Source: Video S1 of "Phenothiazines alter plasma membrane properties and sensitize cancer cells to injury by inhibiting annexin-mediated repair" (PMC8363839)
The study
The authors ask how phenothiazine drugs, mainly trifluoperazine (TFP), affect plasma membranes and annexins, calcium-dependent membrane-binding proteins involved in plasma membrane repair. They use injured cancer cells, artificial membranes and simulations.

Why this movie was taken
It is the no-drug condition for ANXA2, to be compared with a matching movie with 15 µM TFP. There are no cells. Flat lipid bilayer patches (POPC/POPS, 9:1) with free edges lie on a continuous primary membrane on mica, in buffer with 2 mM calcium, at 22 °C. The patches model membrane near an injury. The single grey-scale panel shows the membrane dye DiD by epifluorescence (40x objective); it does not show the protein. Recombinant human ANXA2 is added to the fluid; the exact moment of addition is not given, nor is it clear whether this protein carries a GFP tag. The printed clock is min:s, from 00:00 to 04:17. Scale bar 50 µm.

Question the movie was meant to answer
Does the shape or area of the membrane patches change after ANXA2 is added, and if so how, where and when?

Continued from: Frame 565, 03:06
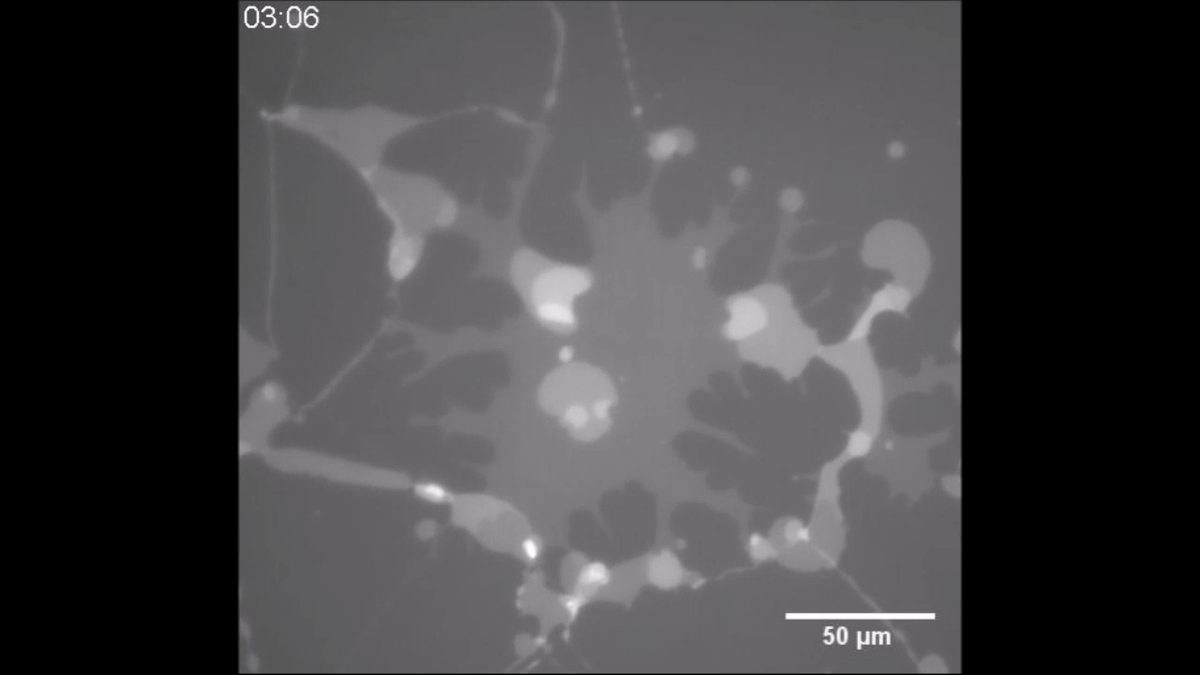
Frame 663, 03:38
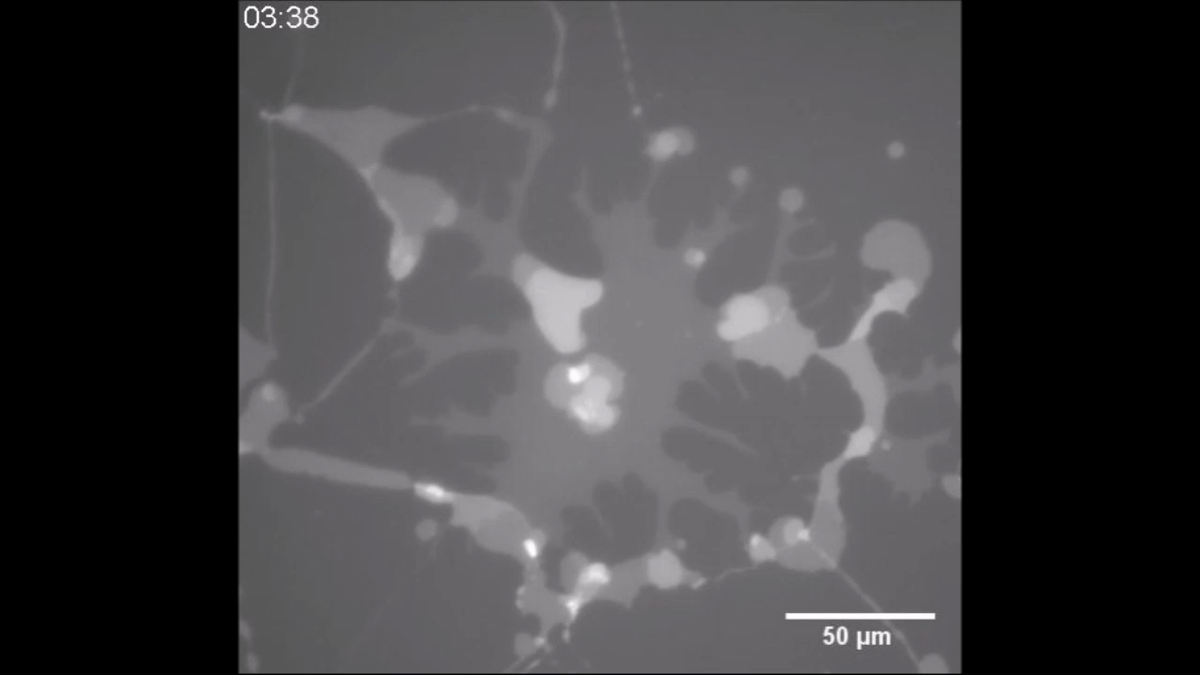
The stacked discs keep folding inward, so membrane continues to gather into thicker structures while the main patch slowly loses area. In the lower-left disc, the two folded bodies join by 03:11 into one that spreads beside a persistent notch. The small round body above then meets this disc, overlapping its margin at 03:16 and lying largely inside by 03:21. Its brightening fits added membrane layers, but overlap alone could explain this, so fusion is unproven. From 03:33, another bright zone forms within the main fold, suggesting further layering.

The upper-left disc's brightest tier instead narrows to a crescent at its lower margin and is gone by 03:38, while the folded region lengthens toward its neighbour. That corrects my suggestion of lasting repeated stacking there: this overlap was transient, perhaps unfolding or merging as lipid flowed. The right-hand fold also grows.

The large bay advances about 4 µm, so slow edge retreat continues alongside this internal folding.

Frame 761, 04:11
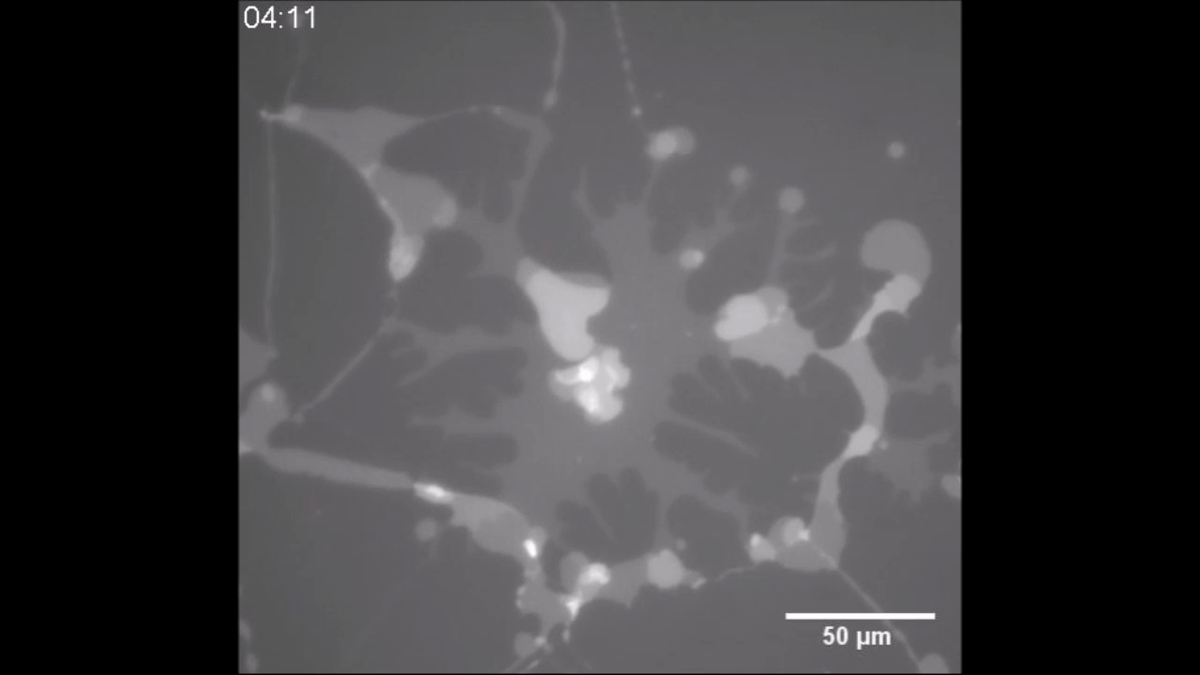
The stacked membrane keeps folding inward, most strongly in the lower-left disc, which collapses from a partly smooth disc into a compact, lobed cluster. A bright spot appears at its right margin by 03:44, that side is indented and joined to the main fold by 03:55, and a bright bent streak crosses it by 04:11. Only a small remnant of thinner layer remains on the left. Folding from several edge sites, probably driven by ANXA2, would explain this better than smooth line-tension contraction, which should leave a rounder outline.

The upper-left fold lengthens until it reaches this cluster at about 03:55; their boundary stays visible, so this is contact, not proven fusion. From about 04:00 a dimmer strip borders its upper margin, perhaps thinner bilayer exposed as the fold slides away or spreading into the bay. The right-hand fold elongates and loses its notch.

The patch's own bays advance about 2–4 µm, so slow retreat continues without rounding up.

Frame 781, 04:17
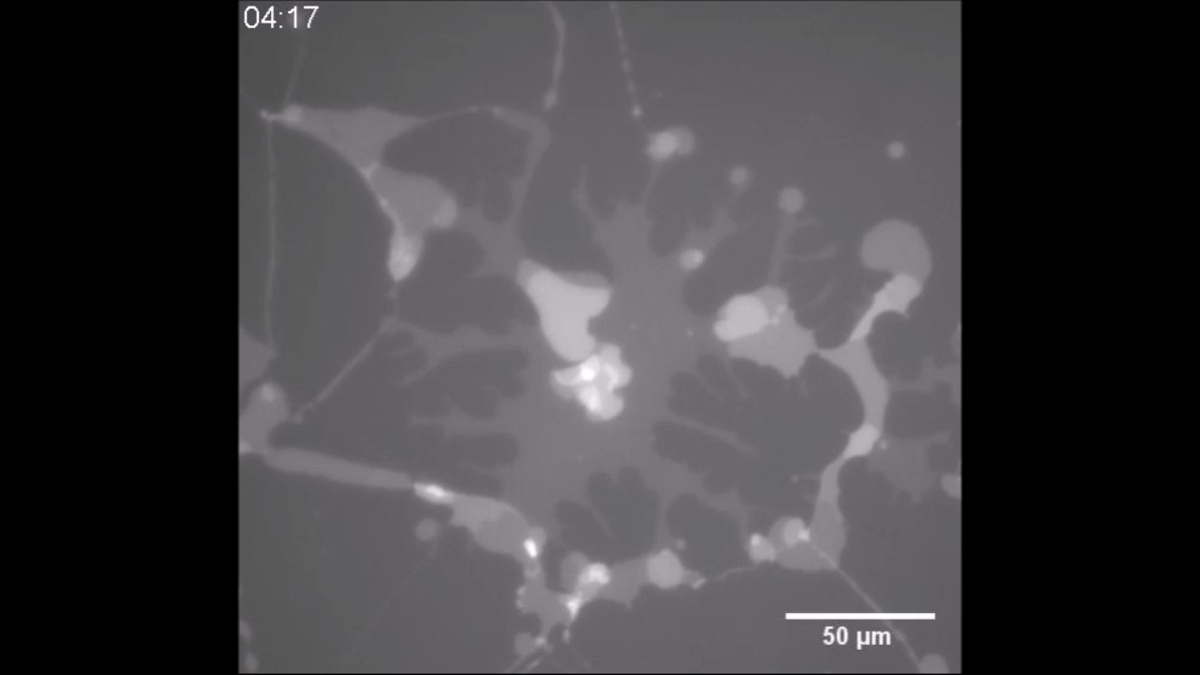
The membrane system changes little in these last 6 s. The main patch's bays and fingers hold position to within about a micrometre, as expected if the slow retreat continues. The folded lower-left cluster shifts its bright internal zones slightly but keeps its lobes, and its boundary with the upper-left fold remains visible, so their fusion is still unproven.

The patch therefore ends neither flat and intact nor fully rolled up: a central sheet survives with branched edges, about half of the original patch area is still covered, and part of the lost lipid has probably gathered in stacked, folded bodies. Fast edge retreat and growth of the interior discs came first, after about 20 s of rest, and folding of those discs followed from about 02:24. The same order, blebs within a minute and folds over minutes, is described for ANXA1, with ANXA2 behaving similarly (PMC6037701). The sequence fits ANXA2 bending membrane while adhesion and pinning resist, but DiD does not show the protein, and this movie alone has no protein-free control.

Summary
Weak adhesion to the underlying membrane, probably with local pinning, holds a fluid POPC/POPS bilayer patch flat against line tension at its free edge. ANXA2 is known to bind PS through calcium and can bend membrane. The patch rested for about 20 s, then began retreating at several edge sites by 00:24 and was scalloped all round by 00:29. From about 00:25 to 00:32, four discs began growing at faint spots already present inside the patch. Bays deepened into branches; the patch lost area fastest around 00:35–00:49, about 200 µm² per second, and one bay still cut inward at close to 1 µm per second until 01:02. Loss slowed to about 20 µm² per second by 01:29–02:33. No continuous bright roll followed the front. Lipid probably flowed into threads, edge bodies and the discs. From about 02:24 the discs folded inward at their margins, and the patch's retreat doubled in rate from 02:33 to 03:06 before slowing again. The lower-left disc became a lobed cluster by 04:11. At 04:17 a central sheet with branched arms remained. The sequence fits ANXA2 overcoming adhesion, but DiD does not show the protein.

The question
Yes, patch shape and area both change: by the end, membrane still covers only about half of the patch's original area. Its flat outline persists at 00:00–00:02; loss starts at the free edge by 00:24 and surrounds the patch by 00:35. Branched bays dominate by 01:29, while the stacked discs fold later, as seen at 03:06 and 04:17. The form is branched retreat with disc growth at interior sites and later folding, rather than smooth rolling; the companion ANXA4 movie, by contrast, shows bright continuous rolls at the retreating edges. This agrees with earlier ANXA2 work, where blebs began at defects, the edge retracted and no response occurred without calcium (PMC6037701). The movie answers how, where and when clearly on its own clock, but only partly as an effect of ANXA2: the addition time is unknown, the protein is unseen and there is no protein-free control here. On its own it says nothing about TFP.

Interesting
1. Four discs grow from faint spots inside the flat patch, while two brighter spots nearby do not grow early on. Some defects may be open to lipid flow and others not. The discs may be blebs that draw patch lipid inward, or extra bilayers fed from the retreating rim; early on they gain only about a fifth of the area lost. Growth and starting sites are clear; structure and source are uncertain. AFM height maps and photobleaching of discs would test layering and lipid exchange.

2. Retreat branches, leaving arms often attached to threads or bodies. Uneven adhesion, pinning or a fingering instability could cause this. The pattern is certain, its cause is not. Vary PS content, calcium or substrate, and map labelled ANXA2 along the arms.

3. The discs fold about two minutes after edge retreat begins, and the patch's retreat speeds up as they do. Folding may need more bound ANXA2 or pull lipid from the patch. The order and the faster retreat are clear; ANXA2's role is probable at best. Compare ANXA2 doses and protein-free buffer, wash out protein before 02:24, and chelate calcium to test reversibility.

